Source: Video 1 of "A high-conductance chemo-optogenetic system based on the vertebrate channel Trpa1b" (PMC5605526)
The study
The authors are developing a chemo-optogenetic tool that pairs a TRPA1 cation channel with a small-molecule ligand sensitive to violet light (optovin or its analogs). They test channel and ligand combinations in zebrafish larvae and in cultured cells.

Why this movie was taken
It belongs to a photomotor response test comparing channel genes put into fish that lack working trpa1b. Three grey-scale panels, labelled in the frames, each show a trpa1b-/- mutant larva at 2.5 days post fertilization, pretreated with 10 µM optovin. Left: control without added channel. Middle: ngn1:trpa1b-2A-mCherry. Right: ngn1:trpa1a-2A-mCherry. The ngn1 promoter drives transient, mosaic expression in Rohon-Beard sensory neurons; mCherry is the expression tag, and no colour is shown here. Whole larvae are stimulated with light; the time and length of the pulse in this movie are not stated. The printed clock runs from 00.000 to 05.103, apparently seconds. No scale is given.

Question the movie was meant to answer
Do larvae in each of the three groups move when exposed to light in the presence of optovin, and if so, when and how?

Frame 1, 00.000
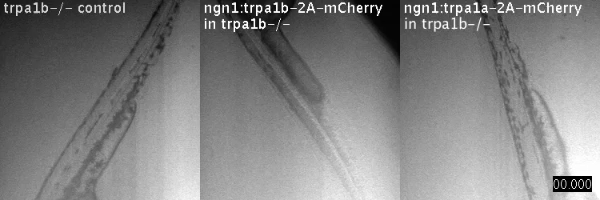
Each panel shows the trunk and tail of a larva at rest, with the reflex circuit under test hidden inside. Rohon-Beard neurons lie in the dorsal spinal cord and branch into the skin. From other work, their excitation drives spinal interneurons and then motor neurons, so the axial muscle on one side contracts and bends the body. Zebrafish normally respond to optovin through Trpa1b: violet light makes the ligand modify the channel, probably at reactive cysteines, and cations enter and depolarise the sensory neuron. These mutants lack that channel, so the control asks whether light can still trigger movement without it. In a mosaic of Rohon-Beard cells, one of the other larvae regains trpa1b and the other is given extra copies of its paralogue trpa1a, which the mutation does not remove. This tests whether each channel is enough to turn light into a touch-like signal.

At clock zero all three bodies are nearly straight alongside the yolk extension, with no bend to indicate one-sided muscle contraction. The melanophores sharply outlined in the control and trpa1a larvae are pigment cells and do not report channel expression. This posture fits a quiet motor circuit, but a single frame cannot establish stillness, nor whether the light is already on or which neurons carry the transgene.

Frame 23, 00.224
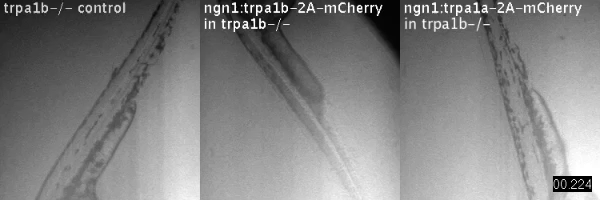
All three larvae receive a light pulse and are still motionless just after it. From 0.193 to 0.214 s every panel whites out completely, and by 0.224 s the brightness is back to its earlier level. This is very likely the violet stimulus, about 30 ms long and at the same clock time for all three fish. During it optovin should modify the channels, while the bodies themselves cannot be seen.

Before the pulse the trunk, yolk extension and, in the control and trpa1a fish, individual melanophores hold their positions, so the motor circuits are at rest with no spontaneous movement. At 0.224 s all three bodies lie exactly where they were before the light. That is about 30 ms after the light came on, close to the 30 ms or so that 30–34 h fish take to turn when Rohon-Beard cells are driven by channelrhodopsin (PMC4904276). The stillness therefore does not yet count against either channel: cation current may still be bringing the sensory neurons to threshold, or their spikes may still be passing through spinal interneurons to the muscle. Subthreshold depolarisation would be invisible here.

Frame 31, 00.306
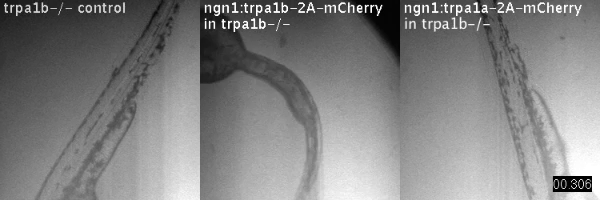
The trpa1b larva has launched a vigorous escape-like response right after the light pulse. Its trunk starts to shift very slightly at 0.234 s, by 0.244 s the front of the body is strongly bent and the yolk has swung into view, and by 0.265 s the fish is curled into a deep C. The trunk curves the opposite way by 0.285 s and is back on the original side at 0.306 s, so axial muscle on the two sides is already contracting in turn. The motor network has gone from rest to alternating drive in about 50 ms.

Movement begins 30–50 ms after the light came on, similar to the roughly 30 ms latency of turns driven by channelrhodopsin in Rohon-Beard cells (PMC4904276). Probably, light-activated optovin opened Trpa1b in enough of these neurons to make them fire, and downstream circuits turned that volley into movement. The control and trpa1a larvae went through the pulse at the same time and stay still, which favours a Trpa1b-dependent response over a general reaction to light. Spontaneous swimming that happened to start then is possible but unlikely. Trpa1a could still act later or be too sparsely expressed.

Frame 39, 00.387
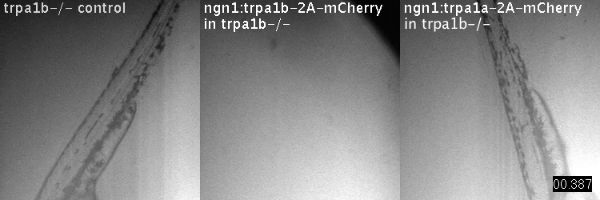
The trpa1b larva has gone from its opening bends into propulsive swimming, and at 0.387 s its body is out of view, having left head first. The trunk is deeply curved at 0.306 s. At 0.316 s the front part of the tail has already reversed its curve while the tip still bends the old way, so the bend is passing from head to tail. Strong curvature to the original side returns by 0.336 s and reverses again at 0.347 s, extending the left-right alternation of the opening bends.

From other work, spinal circuits make this pattern: excitatory interneurons drive motor neurons on one side while crossed inhibition silences the other. The same tail posture returns at 0.306, 0.336 and 0.367 s, so a full left-right cycle takes about 30 ms, or roughly 30 beats per second given the 10 ms sampling. Probably the Rohon-Beard volley only triggered this rhythm, as touch would, because the light had ended well before these strokes. Whether the channel stays open is not visible. The control and trpa1a larvae remain motionless.

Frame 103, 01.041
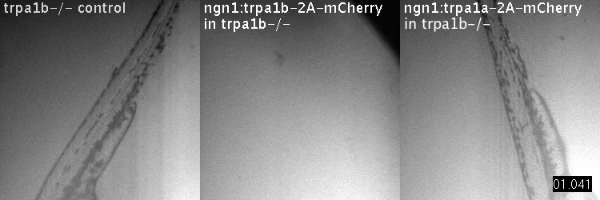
The trpa1b larva takes one more tail stroke at the field's edge as it flees, while the control and trpa1a larvae stay at rest for another 0.65 s. Its tail flicks back into view at 0.398 s, again about 30 ms after the previous stroke to that side, and is gone by 0.408 s. After that it stays out of view, so whether it is still swimming is unknown.

The melanophores and yolk extensions of the other two fish keep the same positions in every frame, about 10 ms apart, so even a brief twitch of the visible trunk is unlikely. Both fish went through the same pulse about 0.85 s earlier, and the light is off, so a Trpa1a response would now have to be much slower than the Trpa1b one. Trpa1a is a working channel: in cultured cells it answers mustard oil much as Trpa1b does (PMC6382835). Probably it passes too little current under optovin and light to bring Rohon-Beard cells to threshold, whether because the ligand activates it poorly or because mosaic expression is too weak or sparse. The panel cannot separate these. The control's stillness is consistent with the loss of Trpa1b removing the light response.

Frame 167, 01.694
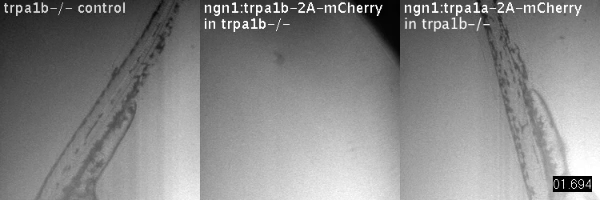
The control and trpa1a larvae remain at rest to 1.69 s, almost 1.5 s after the light pulse that set off the trpa1b larva. In both, the trunk, yolk extension and individual melanophores keep their places in every frame, with no bend, no twitch and no drift that would betray a swim.

The pulse reached all three panels together and ended by 0.224 s, so this weakens the idea that Trpa1a is merely a little slower than Trpa1b. A slow build-up of current remains possible only if channels modified during the pulse stay open afterwards. Failure to bring enough Rohon-Beard cells to threshold is more likely, although subthreshold depolarisation, or firing too sparse to recruit the motor network, would look the same.

The trpa1b larva has not come back into view, so the length of its swimming bout stays unknown.

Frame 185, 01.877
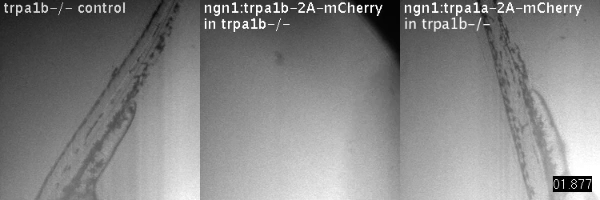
The trpa1b larva is probably coming back toward the field about 1.65 s after the light pulse. A diffuse shadow starts at the lower edge of its panel at about 1.84 s and grows in each following frame, so that by 1.877 s it darkens the side below the dark corner. No trunk, eye or pigment pattern is resolved, so a passing change in illumination cannot be excluded. If the shadow is the larva, it is still swimming or gliding about 1.6 s after its first bend. From other work, a brief sensory volley can trigger a bout that outlasts it, so this would not show that Trpa1b is still conducting; renewed Rohon-Beard firing could also prolong swimming.

The control and trpa1a larvae stay at rest through 1.88 s, with trunks, yolk extensions and melanophores holding their places, so neither motor circuit is driving visible movement. This adds a little to the evidence that Trpa1a, as expressed here, does not bring enough Rohon-Beard cells to threshold, without changing the alternatives.

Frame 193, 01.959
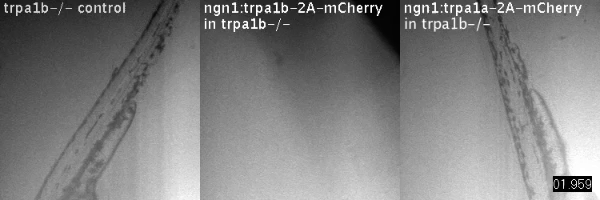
The trpa1b larva is probably swimming past out of focus, about 1.7 s after its first bend. The shadow at the panel's side spreads inward frame by frame, reaching well across by 1.908 s, and is darkest at 1.949 s, when it forms a broad tongue over the trunk's former place. Its lower edge changes from rounded at 1.929 s to pointed at 1.939 s and broad again at 1.949 s, which suggests a bending body. Such a fast, moving outline makes a slow drift in illumination unlikely. With no eye, yolk or pigment resolved, ripples from a nearby swimming fish could also cast it, and the outline changes too smoothly overall to reveal a stroke rhythm, so gliding for part of the pass is still possible.

Swimming this late could be one long bout sustained by hindbrain and spinal circuits, or a new bout driven by further Rohon-Beard firing although the light ended long before. The control and trpa1a larvae stay motionless, so the difference between channels, as expressed here, still holds.

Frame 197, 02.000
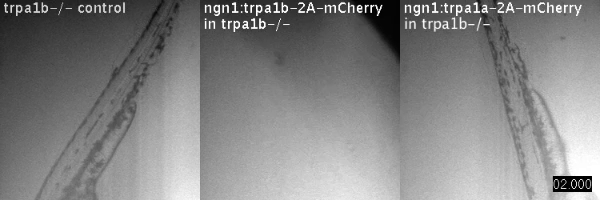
The trpa1b larva is probably moving away from the plane or the field at 2.00 s, about 1.75 s after its first bend. Its shadow still covers about the same area from 1.959 to 2.000 s but fades steadily, to about half its strength, rather than pulling back and returning. The outline changes over these frames, slanted at 1.970 s and more wedge-like at 1.980 s, which fits a body that is bending or turning as it leaves. No stroke can be counted, and ripples remain possible, so active beating cannot be told from a fast glide.

If the fish is still swimming, its spinal rhythm generator is active or has been re-engaged. Continued Trpa1b current in Rohon-Beard cells could prolong it, but so could persistent hindbrain and spinal drive after a brief trigger.

The control and trpa1a larvae keep their posture. Both went through the same light pulse, and neither shows a motor response.

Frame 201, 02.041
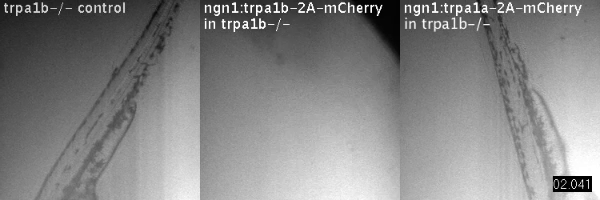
The trpa1b larva is probably leaving, about 1.75–1.8 s after its first bend. Its shadow weakens in every frame from 2.010 to 2.041 s, shrinks quickly after 2.020 s, and ends as a thin band and small patch near the field's edge. The faint outline changes shape from one 10 ms frame to the next, more than it did earlier in the pass, which would fit a tail still sweeping just outside the field or the ripples behind it. The shading never strengthens again, so it gives no sign of a repeating beat and no stroke rate.

The weaker shading reflects position or focus, so it does not show that motor drive is fading or that Trpa1b has closed. The control and trpa1a larvae remain still, with no visible contraction.

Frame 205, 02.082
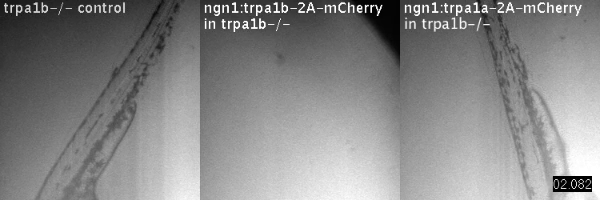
The trpa1b larva, if it cast the passing shadow, has now moved clear of the field. The shade is almost gone by 2.051 s and none returns through 2.082 s; the small spot that remains stays in place and is not part of a moving tail. From its first trace near 1.84 s the shadow came and went within about 0.2 s, which fits a fish passing by under its own propulsion. The larva may still be swimming beyond view or may have stopped, and its absence says nothing about whether Trpa1b is still conducting in its Rohon-Beard cells.

The control and trpa1a larvae show no contraction, so the contrast between channels, as expressed here, is unchanged.

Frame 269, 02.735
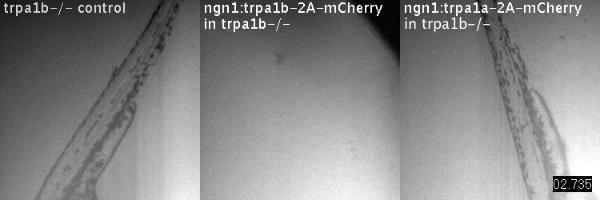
The control and trpa1a larvae stay at rest to 2.74 s, about 2.5 s after the light pulse, with no sign that their Rohon-Beard cells have recruited the motor network. In the trpa1a fish, the trunk melanophores and yolk extension keep their outlines and positions in every frame, so neither a swimming bout nor a brief twitch of the visible trunk occurred. With the shared light long off, slow activation of Trpa1a becomes a little less likely, but weak gating by optovin and sparse mosaic expression remain equally possible.

The trpa1b larva does not return, and no further shadow crosses its panel. Whether it is resting or swimming elsewhere cannot be told, so neither the end of its bout nor the closing of Trpa1b can be timed.

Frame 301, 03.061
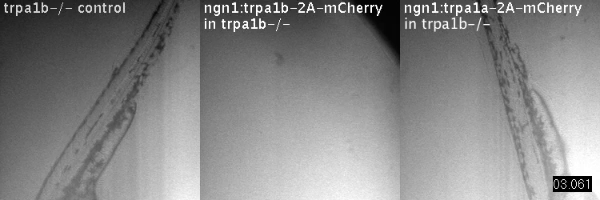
The control and trpa1a larvae remain at rest to 3.06 s, almost 2.9 s after the light pulse. Their trunks, yolk extensions and melanophores hold position in every frame, so their motor networks are still not driving visible movement.

The longer wait adds little to the case against a slow Trpa1a response, because the light has been off since 0.22 s. The stillness also has a limit not yet raised: neither fish is touched or otherwise challenged here, so the movie does not show that its sensory and motor circuits could respond. From other work, trpa1b mutants swim more when warmed, just as their siblings do (PMC5912907), so failure to excite Rohon-Beard cells remains more likely than a faulty motor circuit.

The trpa1b larva stays out of view, with no new shadow to suggest another pass.

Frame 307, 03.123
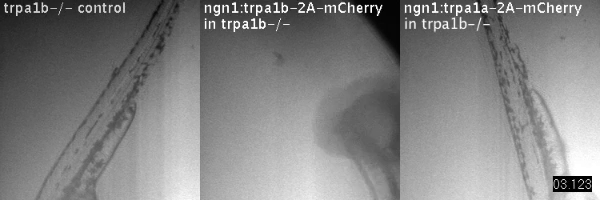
The trpa1b larva is back and still moving vigorously about 2.85 s after its first bend. Its head enters in focus at 3.082 s, with the eye visible inside the rounded outline. The body has partly withdrawn by 3.092 s, then pushes in again at 3.102 s and much deeper by 3.112–3.123 s as a blurred, curved part with a translucent margin and thin lines trailing behind it. Entering, retreating and re-entering within about 40 ms is too abrupt for a glide and fits axial muscle still driving strong bends. The loss of focus suggests the fish is also rolling or changing depth. This also makes a swimming fish a likelier cause of the shadow near 2 s, assuming this well holds only one larva.

Whether this is one long bout or a new one is unclear, because the fish was out of view for about a second and the light had ended long before. Optovin has been described as an irreversible activator (PMC12459677), so continued Trpa1b current in Rohon-Beard cells could re-trigger swimming, but persistent hindbrain drive or contact with the well wall could too. The control and trpa1a larvae remain motionless.

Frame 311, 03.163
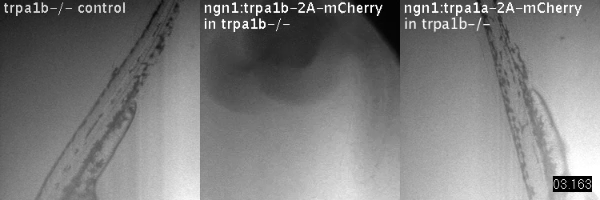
The trpa1b larva is still swimming strongly about 2.9 s after its first bend, coiling and unwinding as it crosses the field. Its body pushes in as a blunt, blurred mass with a translucent margin, and by 3.143 s it forms a wide curved loop. By 3.153 s it shows a dark bulk with a tapering, straighter extension, probably head and yolk with the tail trailing. By 3.163 s most of that bulk lies at the far edge of the field. Going from loop to extension in about 10 ms requires rapid axial muscle contraction, so motor drive is still strong.

Such deep bending could be a turn or a renewed escape, from repeated Rohon-Beard firing through Trpa1b, persistent hindbrain drive or wall contact. The control and trpa1a larvae remain still.

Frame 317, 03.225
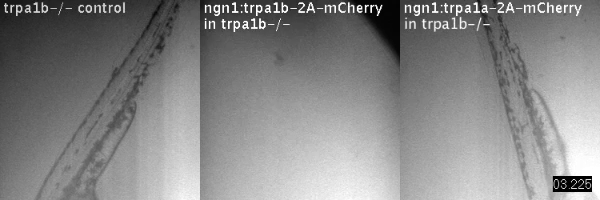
The trpa1b larva makes another forceful bend and swims out of the field, ending a pass of about 0.12 s. At 3.174 s its body forms a deep U, with one limb, probably the tail, reaching toward the dark corner. By 3.184 s that limb has gone and only a dark crescent remains on the opposite side. The crescent breaks up by 3.194 s, the body is gone by 3.214 s, and a faint shade at the edge fades by about 3.23 s. Such a change within about 10 ms needs rapid axial contraction, so the fish leaves under strong motor drive rather than drifting.

Fine curved lines cross the space the body has just vacated and fade within about 20–30 ms. They are probably a wake or surface ripples from the stroke, though a blurred fin fold could contribute.

The exit does not show that swimming stopped or that Trpa1b closed in Rohon-Beard cells. The control and trpa1a larvae remain motionless.

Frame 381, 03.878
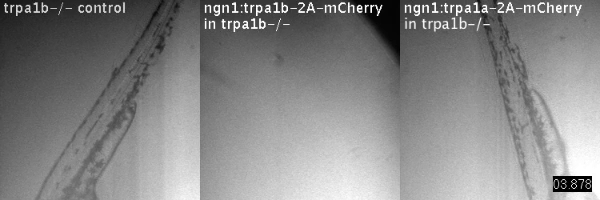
The trpa1b larva stays out of view for most of the 0.65 s after its last pass, and may be nearing the field again by 3.88 s. No body part or shadow appears in any frame until 3.746 s, when a faint, slanted, tapering shade shows at the edge opposite the dark corner. It lengthens smoothly to about 3.82 s and then holds nearly the same shape and angle to 3.878 s. It could be the tip of the tail out of focus, held still or gliding, or suspended material drifting in the stirred water. Its smooth change over 0.1 s shows no tail beat, so it is not evidence of active motor drive. The larva was otherwise swimming elsewhere or pausing. Neither possibility reveals whether Trpa1b still conducts in its Rohon-Beard cells.

The control and trpa1a larvae keep the same posture and melanophore positions, more than 3.6 s after the trpa1b larva's first bend, with no visible motor response.

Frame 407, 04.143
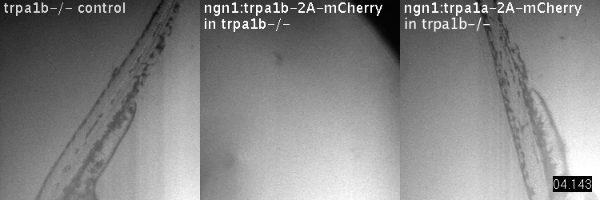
The trpa1b larva is probably entering the field's margin again at 4.14 s, about 3.9 s after its first bend. A diffuse dark patch with a denser core first shows at 4.133 s and is much larger one frame later at 4.143 s. It lies on the same side as the faint shade seen at 3.878 s, not the side from which the shadow near 2 s came. Its sudden onset fits a fish arriving out of focus, though no body part is resolved and ripples could cast it. The earlier shade held still, then withdrew smoothly between about 3.93 and 4.03 s. A resting or gliding tail tip would do this, and so would drifting material, but the arrival on the same side 0.1 s later makes the tail tip somewhat more likely.

If so, the larva paused before moving again, but two frames show neither tail beats nor whether Trpa1b is still driving its Rohon-Beard cells. The control and trpa1a larvae hold their posture, with no visible contraction.

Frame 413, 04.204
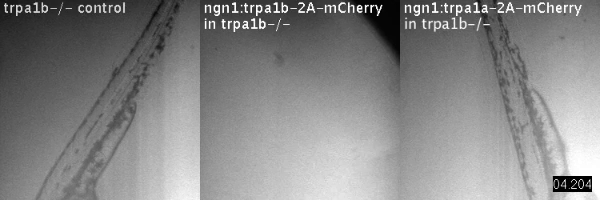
The trpa1b larva is probably swimming quickly past, along the edge of the field, about 3.9 s after its first bend. The patch at 4.143 s becomes a broader shadow with a rounded edge by 4.153 s, moves along the field's edge through 4.164 and 4.174 s, and is largest at 4.184 s, when it stretches across nearly the whole field. By 4.204 s the darkest part lies on the far side. This steady progression across the field in about 60 ms supports the earlier guess that the patch was the fish and makes drifting material unlikely. Ripples from the fish could add to the shadow.

Such speed suggests axial muscle is still under strong spinal drive, though no tail beat is resolved. Repeated Rohon-Beard firing through Trpa1b, sustained hindbrain drive or wall contact could each keep the fish active or restart it. The control and trpa1a larvae remain motionless.

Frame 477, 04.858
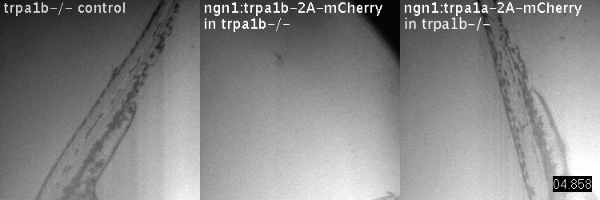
The trpa1b larva probably makes a few last tail strokes just outside the field and then coasts, slowing almost to a stop by 4.86 s. Shading in the far corner swells and shrinks several times, with peaks near 4.225, 4.307 and 4.368 s. These are 60–80 ms apart, slower than the roughly 30 ms cycle of the opening bout, although ripples could contribute. No further swelling follows. From about 4.37 s fine, slightly curved lines lie in that corner, and they sharpen into a thin, dark-edged structure that stays in view and slides slowly and smoothly outward. A body margin drifting into focus fits this better than a struggling tail.

If the swellings are strokes, the spinal rhythm slowed and ended about 4.15 s after the light pulse. What ended it is not visible: Trpa1b current in Rohon-Beard cells may have fallen, hindbrain drive may have run down, or the fish may have met the well wall.

The control and trpa1a larvae keep their posture and melanophore positions, with no visible contraction.

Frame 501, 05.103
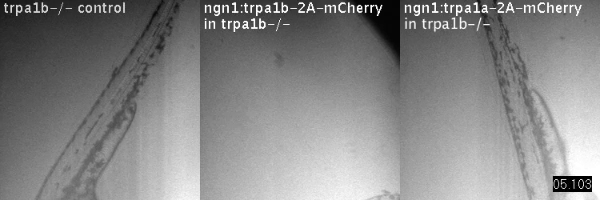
The trpa1b larva has probably come to rest at the edge of the field, about 4.85 s after its first bend. The thin structure in the corner drifts by less than a tenth of the yolk's width between 4.858 and 5.103 s, smoothly and with no stroke, and by 5.103 s it shows a darker, speckled outline that fits a pigmented body margin. Tail beats at any earlier rate would have shifted or blurred it. Too little of the body is in view to exclude movement elsewhere, and a pause would not show that Trpa1b has closed in its Rohon-Beard cells.

The control and trpa1a larvae end as they began, with trunks, yolk extensions and melanophores in place. In this single fish per group, one shared light pulse is followed within 50 ms by vigorous movement where Trpa1b is expressed. It is followed by none where Trpa1a is expressed or no channel is added. Weak gating of Trpa1a and sparse expression remain unseparated.

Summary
In this assay, violet light and optovin should open Trpa1b. The cation current would then fire Rohon-Beard neurons, which recruit spinal circuits and axial muscle much as touch does. All three larvae lie still until a light pulse whites out every panel together from 0.193 to 0.214 s, and are unmoved at 0.224 s. The trpa1b larva starts to shift at 0.234 s, is strongly bent by 0.244 s and curled by 0.265 s. From then its bends alternate and travel tailward, with a cycle of about 30 ms. It has left the field by 0.387 s, apart from one tail flick at 0.398 s.

Its activity outlasts that first bout. A shadow, probably the fish, passes at 1.84–2.05 s. The fish itself returns head first at 3.082 s, coils and unwinds strongly, and is gone by 3.214 s. Another probable pass follows at 4.133–4.204 s, with slower swellings of shade to about 4.37 s. A thin, pigmented margin then slides slowly in one corner and is nearly still by 5.103 s, suggesting rest.

The control and trpa1a larvae keep their trunks, yolk extensions and melanophores in place throughout, so neither visibly recruits its motor network.

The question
The movie answers this for one fish per group. The trpa1b larva moves: movement begins at 0.234 s, 30–50 ms after light onset and 10–20 ms after the pulse ends, with a deep bend by 0.265 s, alternating swimming to 0.398 s and a clear return at 3.082–3.194 s. The control and trpa1a larvae show no movement in any frame from 0.000 to 5.103 s, apart from the roughly 30 ms hidden by the pulse, after which both lie exactly where they were.

The contrast supports Trpa1b, and not Trpa1a as expressed here, restoring the light response. The timing makes chance swimming unlikely, but one fish per group, unseen mosaic expression and no pulse without optovin leave weak expression, and a light effect that does not need the ligand, untested.

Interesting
First, the trpa1b larva is still moving forcefully about 2.9 s after a pulse of about 30 ms. Trpa1b may keep re-exciting Rohon-Beard cells, since optovin has been described as irreversible (PMC12459677), or a brief volley may start lasting hindbrain drive. The late movement is certain; its cause is not. Calcium imaging of Rohon-Beard cells, with pulses of different lengths, would separate these.

Second, the latency of 30–50 ms is similar to the roughly 30 ms seen when channelrhodopsin drives single Rohon-Beard cells in younger fish. There, turns evoked by several cells survive cutting the spinal cord from the hindbrain (PMC4904276). A mosaic of Trpa1b cells may therefore fire together and start the bend within the spinal cord. I am fairly sure of the latency, but not of the route. Spinal transection or Mauthner-cell ablation in these fish would test it.

Third, the trpa1a larva's stillness could hide subthreshold current or sparse firing. This is a guess, since only movement is visible. Rohon-Beard recordings during light, matched for mCherry, would reveal hidden excitation, and a touch afterwards would confirm that the motor circuit works.

